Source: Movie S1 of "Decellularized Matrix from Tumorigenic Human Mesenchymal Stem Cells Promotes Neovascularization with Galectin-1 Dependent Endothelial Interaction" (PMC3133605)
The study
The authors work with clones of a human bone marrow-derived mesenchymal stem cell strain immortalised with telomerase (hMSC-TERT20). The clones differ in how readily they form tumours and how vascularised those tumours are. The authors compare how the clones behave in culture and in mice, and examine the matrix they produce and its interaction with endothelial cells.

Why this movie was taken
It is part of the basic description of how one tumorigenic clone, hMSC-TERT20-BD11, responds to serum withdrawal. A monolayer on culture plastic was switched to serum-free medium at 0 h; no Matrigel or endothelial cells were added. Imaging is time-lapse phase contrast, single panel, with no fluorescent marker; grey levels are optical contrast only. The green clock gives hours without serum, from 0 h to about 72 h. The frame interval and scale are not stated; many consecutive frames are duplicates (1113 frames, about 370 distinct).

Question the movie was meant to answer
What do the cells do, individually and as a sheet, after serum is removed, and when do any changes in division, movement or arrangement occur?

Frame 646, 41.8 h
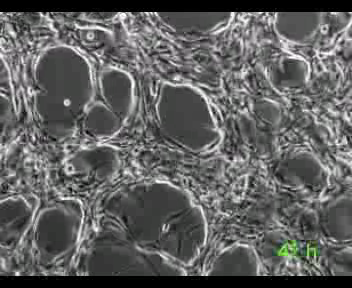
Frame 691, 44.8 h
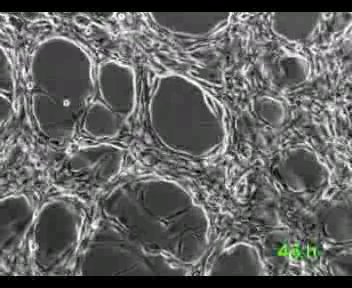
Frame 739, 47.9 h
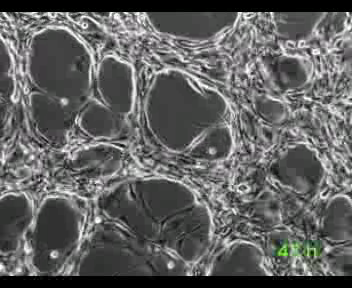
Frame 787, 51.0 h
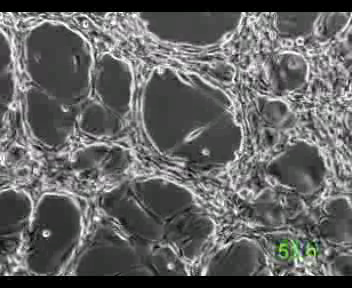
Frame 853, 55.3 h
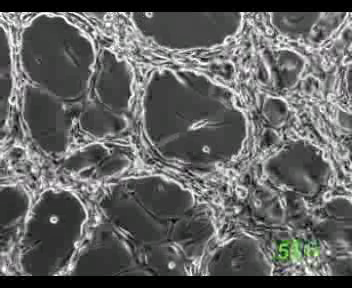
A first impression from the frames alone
A coarse cord network forms on plastic with no added gel or endothelial cells. Seen: cells condense into bundles several cells wide, meeting at mostly three-way nodes around rounded gaps by 42-59 h. Gaps also subdivide, shift and merge. Known: tension-balanced networks favour three-way junctions, and endothelial-like cord patterns can be produced by traction on matrix. Inference: the clone may make enough of its own matrix to pattern vessel-like cords, although passive dewetting of a contracting sheet would look similar. No lumen or endothelial identity is shown.

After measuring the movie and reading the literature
Starved stem-cell sheet opens into a cord network
After serum is removed, holes open in one filmed sheet of these stem cells and the cells between them line up as a net of cords on bare plastic, which is the result the source paper itself reports with this movie.

What this movie cannot test comes first: it has no force, adhesion or matrix signal, and cells could not be counted across hole opening. It is one field of one clone.

What is seen is clear. After serum withdrawal the sheet opens rounded holes, and the cells between them become cords. Cell-free area grows from about 4% at 25 h to 22% at 56 h. All 12 gaps measured widen from 37 to 44 h. Cells beside the gaps run parallel to the rim in 39 of 39 gap readings between 31 and 56 h, 32 of them beyond displaced-mask controls. In two gaps followed by eye, thin strands split the space; later strands fray.

Some measurements are weaker or go the other way. Rim flow is outward in 38 of 47 gap readings, but only 8 exceed control. By 56 h only 7 of 12 gaps are larger than at 37 h by rim radius, a method that stops at strands and cells within gaps. An apparent late inward drift did not survive: 0 of 12 gaps exceed control. Nodes are mostly three-way (51 of 58), but random discs give 90-98%, so they say nothing about balanced tension.

The best explanation, at about 65%, is contractile retraction of the sheet, with cords as what remains between holes. The contraction is inferred. It is supported by smooth muscle sheets that open holes this way, where blebbistatin suppresses clustering, and by reported smooth-muscle actin in BD11. Self-made matrix may contribute: matrix left after removing BD11 cells keeps a network and guides endothelial cells. That shows patterned matrix at 72 h, not which came first. Local cell death is not excluded.

The source paper reports the finding outright. It describes division, then condensation with retracting lacuna borders, then a honeycomb-like network, without Matrigel. It also supplies some of the proposed checks. Starved BC8 opens lacunae but dies. Primary hMSC sometimes form cords on plastic. The phenotype is called more pericyte than endothelial. Early holes are therefore not special to BD11; the lasting network distinguishes it from BC8, the only other clone compared. One panel disagrees: control-siRNA BD11 starved for 3 days is nearly gap-free, while panels with serum show gaps (Fig 5D-G). All six figures were opened; Figs 2, 4 and 6 are mouse work.

Verdict: a real observation, already the source paper's result. Only the measurements are added.

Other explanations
1. Self-made matrix patterns the cords (first reader's and authors' view): about 40% as a contributor, 15% as main cause; not exclusive with contraction. For: decellularised BD11 matrix keeps a network and guides seeded endothelial cells, and differs from BC8 matrix (Fig 3, Fig 5I-L). Against: this shows patterned matrix at 72 h, not that it came first. Untested here: no matrix signal.
2. Gaps caused by cell death and detachment: about 15%. For: starved BC8 also shows gaps with rounded cells at day 2 (Fig 1E); both clones form lacunae within 6 h; weak per-gap flow leaves room for it. Against: outward flow in 38 of 47 readings, few rounded cells before about 60 h by eye, and rising BD11 cell number (Fig 1J).
3. Endothelial-type vessel formation: under 5%. No lumen or marker in the movie; CD31 and VEGFR-2 are low and the phenotype is called more pericyte than endothelial. The lumens shown in Fig 3H-J are of seeded TIME endothelial cells on matrix, and those in Fig 2 are in host vessels, not BD11 cords.
4. Image artefact: under 1%.

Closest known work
PMC3133605 (opened; nearest): same cells, movie and conclusion. Left over here: only measurements (gap area, per-gap widening, alignment) and the point that three-way nodes are uninformative; no new biology.
PMC10008632 (passages opened): smooth muscle sheets on plastic or fibronectin-coated glass open holes by contraction, then retract and dewet; blebbistatin slows or stops cluster formation. Same: hole opening and rim retraction in a dense contractile sheet. Differs: smooth muscle growth medium, and the end state is 3D clusters, not a lasting network.
PMC12524158 (passages opened): MRC-5 fibroblasts form cord networks. Same: non-endothelial mesenchymal cells make vessel-like cords. Differs: on Matrigel.
PMC13469578 (search abstract only): modelled and observed spontaneous holes in MDCK monolayers. Differs: epithelium.
F-2C on plastic is known here only through the source paper.

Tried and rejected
Three-way nodes as evidence of tension balance: random discs give the same share. Late inward rim motion as network failure: pooled value -0.77 px at 68.5 h, but 6 of 12 gaps are still outward and 0 of 12 are inward beyond control. Rim radius from 56 to 72 h falls in 6, rises in 4 and is unchanged in 2 of 12 gaps, so the late fall in empty area cannot be divided between closure and cells or debris inside gaps. Drift or splice as cause. Cell and mitosis counts: not attempted, resolution and compression too poor. Literature searches found no other spontaneous serum-free cord network of mesenchymal cells on plastic; title and abstract words only.

